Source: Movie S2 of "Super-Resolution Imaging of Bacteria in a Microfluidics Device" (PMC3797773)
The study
The authors build a simple flow chamber (a melted parafilm mask between a coverslip and a glass slide) for single-molecule super-resolution imaging of bacteria. Cells are held on a coverslip coated with either poly-L-lysine or chitosan, a linear polysaccharide, and the authors compare this with the usual agarose pads.

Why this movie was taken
It is part of the tests of the chitosan coating. Exponentially growing Bacillus subtilis cells were injected into a chitosan-coated chamber, left to settle and rinsed with a strong flow, then filmed at 23°C with a constant supply of fresh medium (20% LB, 5 µl/min). It is a single bright-field panel with no fluorescent marker. One image was taken every 2 min; the printed clock runs from 0 to 182 min. There is no scale bar. The strain is not stated for this movie, nor whether these cells had a super-resolution acquisition beforehand. Movies S1 and S2 have the same caption.

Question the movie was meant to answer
How do B. subtilis cells behave over time on a chitosan-coated surface under medium flow, in terms of growth, division and position?

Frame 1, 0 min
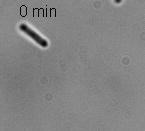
A single *Bacillus subtilis* cell has settled on chitosan and survived the rinse, so adhesion already holds it against flow. Chitosan probably binds it through charge: its amines can carry positive charge, while the Gram-positive wall is rich in anionic teichoic acids, though chitosan is only partly protonated near neutral pH. The cell lies flat, with both poles sharp in the same focal plane, which suggests contact along much of its length.

In other work, this species elongates by inserting peptidoglycan along its side wall, guided by MreB filaments, while its poles stay largely inert. FtsZ then directs a septum across midcell, and autolysins later split the daughters, which may stay joined as a chain. An attached rod must therefore slide or renew its contacts as it lengthens. The experiment asks whether chitosan holds cells while still permitting this growth, with flow supplying nutrients and pulling on anything loosely held.

For now the cell is a straight, smooth rod about four to five times longer than wide, with no visible constriction. A finished septum could still be hidden, since *B. subtilis* septates with little early indentation and no membrane is labelled. Another cell just enters the field at its edge. One frame cannot show growth; change in length will.

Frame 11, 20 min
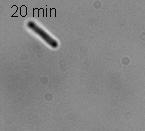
The cell is growing on chitosan: its length rises by roughly a tenth in 20 min while its width stays about constant, as expected if wall insertion is confined to the cylinder. Continued at this rate, it would take about two hours to double, plausible for *B. subtilis* at 23°C in dilute LB. So attachment has not stopped growth, and probably has not seriously damaged the envelope. No constriction shows, so division may be under way only as an unseen septum.

The whole rod also moves steadily sideways by a little over a quarter of its length, with its orientation nearly unchanged. Most of this is stage drift rather than creep: in Movie S1, whose lamp flicker matches this movie frame by frame and which therefore shows another part of the same recording, three cells shift the same way by nearly the same distance in these 20 min. The neighbour behaves differently. Its end leaves and re-enters the field and jumps sideways between frames, which steady drift would not produce, so it is probably held less firmly.

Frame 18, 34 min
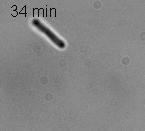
The cell keeps elongating on chitosan, gaining roughly another tenth in 14 min at unchanged width. This extends the growth seen earlier and gives a doubling time of a little under two hours, so contact with chitosan has brought no visible slowdown. Side-wall synthesis is presumably still feeding the cylinder, with turgor stretching the new wall.

The rod begins to look slightly narrower or bent near its middle. That could be early division or uneven adhesion along the side, but it is close to the resolution limit and no daughters can be distinguished.

The whole cell also continues sideways, by about 15% of its length, while its angle barely changes. Most of this is again stage drift, because the cells of Movie S1, filmed in the same recording, shift the same way by nearly as much. The cell itself is therefore close to stationary on the chitosan apart from its lengthening. The neighbour's edge reappears briefly twice, at places well apart, while this cell does not jump, which supports looser attachment there.

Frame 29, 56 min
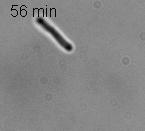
The cell keeps growing on chitosan and begins to bend as it does so. It gains about 15% in length in 22 min at constant width, doubling in roughly 100 min, so neither adhesion nor nutrient supply has slowed wall synthesis; if anything it is slightly faster than at the start.

The rod is nearly straight until about 42 min, then holds a gentle S-curve that is clearest by 52-56 min. Both sides curve together, which favours the bend over the narrowing suggested earlier. One likely cause is uneven adhesion: if some side-wall contacts hold while wall is inserted between them, elongation puts the rod under compression and it buckles slightly. A hidden septum could make a flexible joint, but that would more simply give one midcell kink. No daughters can be distinguished.

The cell still shifts sideways by about 15% of its length, more slowly than before, turning only a few degrees. The cells of Movie S1 slow at the same time, so stage drift still supplies much of this. The rest fits growth: the pole away from the clock moves about twice as far as the other, as if lengthening mainly pushes that end outward.

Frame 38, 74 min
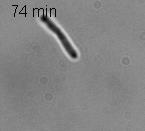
The cell keeps elongating, but its two halves now turn independently on the chitosan. The half nearer the clock holds its angle within a few degrees, while the other swings through about 10°, mostly between 62 and 68 min. The gentle S-curve thus sharpens into one main bend close to midcell. Stage drift cannot produce such unequal movement, so at least this part of the cell is sliding or renewing its contacts, perhaps driven by growth against uneven adhesion or by flow.

A single bend here makes a hidden septum more plausible than I judged at 56 min, since a completed cross-wall could separate two turgid daughters still joined by their outer wall. Buckling of one undivided cell remains possible, because no clear notch or gap appears.

Length rises by roughly a sixth in 18 min at unchanged width, somewhat faster than before, though the clock obscuring one pole makes that acceleration uncertain. Growth is certainly not slowing on chitosan.

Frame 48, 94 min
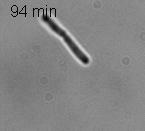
The cell now looks close to becoming two daughters: the broad bend has tightened into a short joint, slightly narrowed from about 88 min and clearest at 94 min. Meanwhile the half away from the clock swings back about 5°, so the rod is straighter overall. Simple buckling should smooth out as a rod straightens, so a sharper joint favours a septum there, perhaps with autolysins beginning to split the shared wall. The halves remain joined, and without a membrane label, completed cytokinesis is not proven. The 74-min view that there was no clear notch no longer holds.

Both halves lengthen, adding roughly a fifth to the visible length in 20 min at unchanged width. This supports the faster growth suspected at 74 min, although one pole is still obscured by the clock. The visible end of the clock-side half moves little, the joint more and the free pole most. This gradient fits growth pushing the free end across chitosan, better than uniform drift.

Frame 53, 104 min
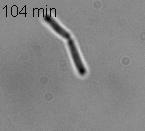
The two halves now behave as jointed daughters: the half away from the clock swings through nearly 20° about the joint, while its partner holds its angle. The swing begins around 98 min, builds frame by frame and is largest at the end, undoing the earlier straightening. By 104 min the joint is a distinct notch with a squared-off end on each side, which greatly strengthens the case for a completed septum, although no membrane is labelled and the daughters remain attached.

Autolysins, probably including LytF, may be cutting the shared wall faster on one side, leaving a hinge on the other. The push would come from growth: the joint advances along the clock-side half's axis, which could lever the other half around its weaker contacts. Flow may help, but the earlier reversal argues against steady drag alone.

Visible length rises by about a tenth, although part may be the clock-side half sliding into view. Chitosan therefore retains the pair without fixing its orientation.

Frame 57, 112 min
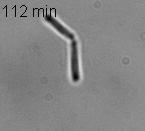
The daughter away from the clock swings about another 18° around the joint, so the bend between the pair grows from roughly 30° to nearly 50°. This time the motion comes in two phases. Until 108 min its free pole barely shifts sideways while the joint keeps advancing, so the daughter pivots as if its outer end were held. Between 108 and 110 min the free pole moves abruptly and turns the cell about 10°, after which it nearly stops. This resembles stick-slip: growth probably loads a few chitosan contacts near that pole until some give way and others form. A change in flow could also have pulled it loose.

The joint stays narrow and bridged on the same side, as a hinge of uncut wall would do, so separation is still incomplete. Both daughters appear to lengthen by several percent, though the clock hides one pole. The clock-side daughter hardly turns, so the two are held unequally while both continue to grow.

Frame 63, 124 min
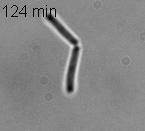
The pair keeps growing while its joint tightens, and the daughter away from the clock now bends as well as swings. It turns about 13° overall, mostly in two steps (112-114 and 116-118 min) with a pause between and only slow motion afterward. This supports the stick-slip reading at 112 min. From 118 min it also holds a gentle curve, its outer half turned less than the half near the joint. The chitosan contacts near its outer end probably resist while the advancing joint pushes the inner end sideways. A new septum could also allow such a bend, but nothing marks one.

The clock-side daughter is not fixed either: it turns gradually by about 5°, so the angle at the joint widens only to about 55°. The waist there looks thinner, consistent with continuing wall cleavage, yet the daughters remain joined.

The fully visible daughter lengthens by roughly an eighth in 12 min, implying doubling in a little over an hour. Growth therefore seems faster than at the start, though the changing joint blurs that measurement.

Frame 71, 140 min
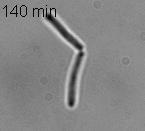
Both daughters keep growing, and now both bend, so neither is sliding as a free, rigid rod. The daughter away from the clock lengthens by roughly a fifth in 16 min, doubling in about an hour, which supports the faster growth noted at 124 min. From 138 min its core looks thinner within a duller, wider halo, most clearly along its length away from the joint, while the clock-side daughter keeps its full contrast. A stage focus change would affect both, so this cell has probably begun to lift slightly off the chitosan.

Its free pole kicks sideways between 126 and 130 min, turning the cell about 4°, then partly returns while the joint keeps advancing. The inner half thus leans further than the outer half and the curve deepens, as continued growth against uneven chitosan contacts would produce.

The clock-side daughter, straight before, acquires a slight bend of 5-10° near the middle of its visible part, clearest from 136-138 min. The mother bent similarly before her joint appeared, so a new hidden septum is possible in either daughter, but neither shows a notch. The old joint is narrow and still linked: wall cleavage remains incomplete.

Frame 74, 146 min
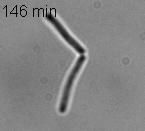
The daughter away from the clock breaks its outer hold and swings on the chitosan, turning about 10° overall. Its free pole barely shifts until 142 min, then slides sideways and outward in both following steps. After the joint had pushed against a lagging outer half, this is the slip half of stick-slip, although flow could have helped.

The curve does not relax when the pole slips: the inner and outer halves turn by similar amounts, leaving the bend of roughly 10-15° as it was. Simple elastic buckling should straighten on release, so contacts may persist along the side, the wall may have grown into a curve, or a hidden septum may form a flexible joint. No notch marks one.

This cell lengthens by nearly a tenth in 6 min, matching the roughly one-hour doubling. Its core is thinnest at 142 min and then widens only partly, staying paler than its sister, whose contrast never changes. The partial recovery argues against true shrinkage and fits a cell held loosely, slightly raised and partly settling back. The clock-side daughter keeps its slight bend and turns only a few degrees; the sharper joint still links the pair.

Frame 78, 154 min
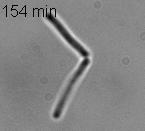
The daughter away from the clock now looks loosely tethered at its outer end. Its free pole kicks sideways between 146 and 148 min, goes roughly halfway back by 150 min, then swings out again more gradually, for a net turn of about 8°. Pure stick-slip under growth would not readily reverse, so a recoil of the hinge or remaining contacts, or a flow fluctuation, probably adds to the push. The similar kick and return at 126-130 min supports this.

A bend of about 10° survives these movements and looks more localized near mid-length. That makes a hidden septum somewhat more plausible than buckling, though no notch marks one and curved wall growth remains possible.

This cell gains roughly a tenth in length in 8 min, so the one-hour doubling continues. Its middle thins and pales again, slightly at 148 and 152 min and strongly at 154 min, while its free pole stays darker and the clock-side daughter keeps full contrast. The middle of the body is therefore probably rising off the chitosan. The clock-side daughter barely turns as its inner pole advances along its axis, folding the pair further, yet the narrow joint still holds.

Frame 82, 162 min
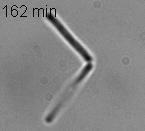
The daughter away from the clock is losing its grip on the chitosan and lifting part of its body out of the focal plane. The paling already present at 154-156 min deepens steeply from 158 min, until the outer two-thirds is faint within a dull halo, while the third beside the joint and the whole clock-side daughter stay dark. The fading accompanies a swing of about 8-10°, mostly between 156 and 160 min, as expected if contacts give way. Its middle is faintest and its pole darker, so the rod is probably arching between joint and pole, although a tilted end could look similar. In other work, *E. coli* on unsuitable chitosan batches adheres mainly by the cell poles, becomes twisted and detaches (PMC6703423); the same weakness may act here. Lysis seems less likely: the fade is gradual, milder episodes partly reversed at 144 and 150 min, and visible length still rises by roughly a tenth.

Both daughters' bends largely relax, so strained contacts now explain them better than curved wall growth; new septa are not excluded. The clock-side daughter advances along its axis, still anchored, and the narrow joint now probably helps retain its loosened sister.

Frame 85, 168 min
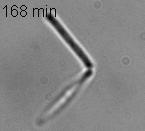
The daughter away from the clock is peeling further off the chitosan, though the joint still tethers it. Its middle reverses contrast from dark to a bright core with dark flanks at 164 min, and the change strengthens and reaches nearly to the free pole by 168 min. The clock-side daughter stays sharp, so this is local defocus from lifting, not stage focus. Lysis becomes still less likely, since a ghost should fade rather than acquire a strong bright core. The pole, now fading too, was probably the last outer contact: the arch suggested at 162 min seems to be giving way to a more general lift.

By 166-168 min the bright core is split by a dimmer band near mid-length. A new septum there could cause it, though uneven tilt might too.

The cell swings about 7-8°, fastest between 164 and 166 min, as its pole shifts outward. Release, the advancing joint and flow could all contribute. Its visible length rises only about 5%, but tilt would foreshorten it, so slower growth need not follow. The anchored sister gains nearly a tenth in visible length and turns about 3°, folding the pair beyond 80°; a faint narrowing appears at her midcell by 168 min.

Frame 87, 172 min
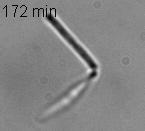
Both daughters now show signs of a new midcell division. In the anchored sister the rod narrows smoothly at midcell, to about a fifth less than its flanks by 172 min, without a kink. In the lifted daughter the bright core stays split by a dimmer band at mid-length, and from 170 min the cell bends there by roughly 10-15°. With few contacts left to strain it, a septum acting as a flexible joint is the better explanation, though flow or uneven tilt could also bend its image and no membrane is labelled.

The lifting spreads inward toward the old joint, so chitosan now holds this cell mainly through its sister. The dark, in-focus stretch beside the joint shrinks to about half its length, steadily across both steps. The free pole loses its remaining dark contrast, which supports the general lift suggested at 168 min.

The lifted daughter turns another 4-5°, but its free pole barely moves while the joint advances, so the anchored sister's growth explains the swing without a new slip. The sister's visible part gains about 5% and turns about 2°, folding the pair to about a right angle. The joint remains bridged: wall cleavage there is still incomplete. The lifted cell's apparent length rises only about 2%, and tilt still prevents a reliable growth estimate.

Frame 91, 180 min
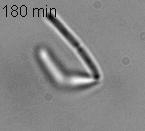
The two sisters are probably completing another round of division almost together, leaving a chain of four. In the lifted daughter, a bend of about 10° at mid-length sharpens to roughly 20-30° by 176 min, 35° by 178 and 55-60° by 180, between two stiff, nearly equal arms whose bright cores are separated by the same dimmer gap. In the anchored sister the midcell waist seen at 172 min deepens gradually, to about a third below its flanks by 180 min, where it has become a sharp notch; she stays nearly straight until 176 min and bends about 10° at the notch by 180. These focal joints favour new septa with partial wall cleavage over the strained contacts preferred at 162 min. Without a membrane label, cytokinesis remains unproven.

The lifted arms move slowly until 176 min, then faster; between 178 and 180 min the outer arm turns about 55° and the inner about 35°. This is too fast for growth, so flow probably sweeps the loosened arms around compliant hinges. The last dark stretch beside the old joint shrinks to a point, leaving the original hinge as the only visible tether. Chitosan thus holds the anchored sister but not every descendant.

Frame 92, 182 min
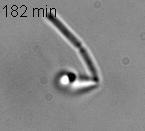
The outer cell of the lifted daughter has probably tipped nearly upright, swinging around the new mid-length joint. Its long, blurred body collapses within 2 min into a compact, intense bright-and-dark pair at the end of the inner arm, as expected if a rod viewed almost end-on focuses the light. So large a rotation supports a completed septum with a compliant hinge. Steady flow alone should tend to lay a tethered rod downstream, so this may be a tumble caught mid-swing. Detachment or lysis of the outer cell cannot be excluded from one frame, but neither readily explains such strong, compact contrast.

The inner arm turns only about 5° and stays tethered at the original joint. The anchored sister's constriction sharpens and its bend grows to nearly 20°, with the half beside the old joint doing most of the turning, strengthening the case for a second septum.

Over three hours, then, chitosan permits growth and probably two rounds of division, but holds the descendants unequally: the chain stays largely through one anchored cell line.

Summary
A *B. subtilis* rod grows while chitosan holds it against flow, so it must slide or renew its surface contacts as its side wall lengthens. The cell starts as one straight rod at 0 min and lengthens at nearly constant width, doubling in about two hours at first and in about one hour by 124-154 min. A gentle bend appears from about 42 min, sharpens near midcell by 74 min and becomes a narrowed joint at 88-94 min, then a distinct notch at 104 min. This probably marks a septum with the shared wall only partly cut, because the daughters stay linked to the end.

The growing pair folds around this hinge, partly in jumps that suggest contacts breaking and re-forming. One daughter shows slight local loss of focus from 138 min and, from 154-158 min, lifts progressively off the surface while its sister stays in focus. First signs of new midcell joints appear in both daughters at 166-172 min and open into hinges by 176-182 min, probably making a chain of four. At 182 min the outermost cell has probably tipped nearly upright.

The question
The movie answers this partly. Growth is clear: visible length rises about fourfold by 154 min (compare 0, 74, 124 and 154). Division is well supported by the notched, hinged joint at 104-124 min, and a second round is likely at 172-182 min, but without a membrane label septa are inferred, and no daughter is seen to separate here. Position is held only incompletely. The shift of the whole cell in the first hour is mostly stage drift, shared by the cells of Movie S1, which comes from the same recording. One daughter then swings and lifts, while its sister largely keeps her place. Movie S1 shows where this can lead: a linked daughter swings abruptly at 24-26 min and is gone by 34 min, another blurs at 128 min and is gone by 132, and the field is empty at 162 min. Chitosan therefore permits growth without fixing orientation or retaining every descendant. Few cells, no uncoated control and a pole touching the clock limit generalization.

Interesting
First, sister cells adhere unequally: one stays flat while the other peels off. They may differ in wall charge, hydrolase activity or pulling by flow, or the coating may be patchy; in other work chitosan batches differ greatly, and *E. coli* held mainly by the poles twists and detaches (PMC6703423). The difference is clear here, its cause unknown. Many lineages filmed with flow reversed, on labelled chitosan, would separate these.

Second, growth speeds up, from roughly two-hour to one-hour doubling. The cells of Movie S1 also accelerate, from about two hours to an hour or less, so this is not peculiar to one lineage. Recovery from transfer, cooling or rinsing is a likely cause, though a slow rise in temperature or fresh medium could contribute. Pre-adapted controls with temperature logged would test it.

Third, the first joint stays bridged for almost 90 min after it narrows, while both daughters show new midcell joints within a few minutes of each other. Slow wall cleavage could keep a poorly attached sister tethered, with division timing still matched. In other work LytF, CwlS and LytE are the main hydrolases that separate sisters (PMC10653849). The tether is fairly certain; the synchrony is tentative, because defocus could hide an earlier start in the lifted cell. A membrane dye with FtsZ-GFP would time septation, and LytF mutants or overexpression would test the tether.

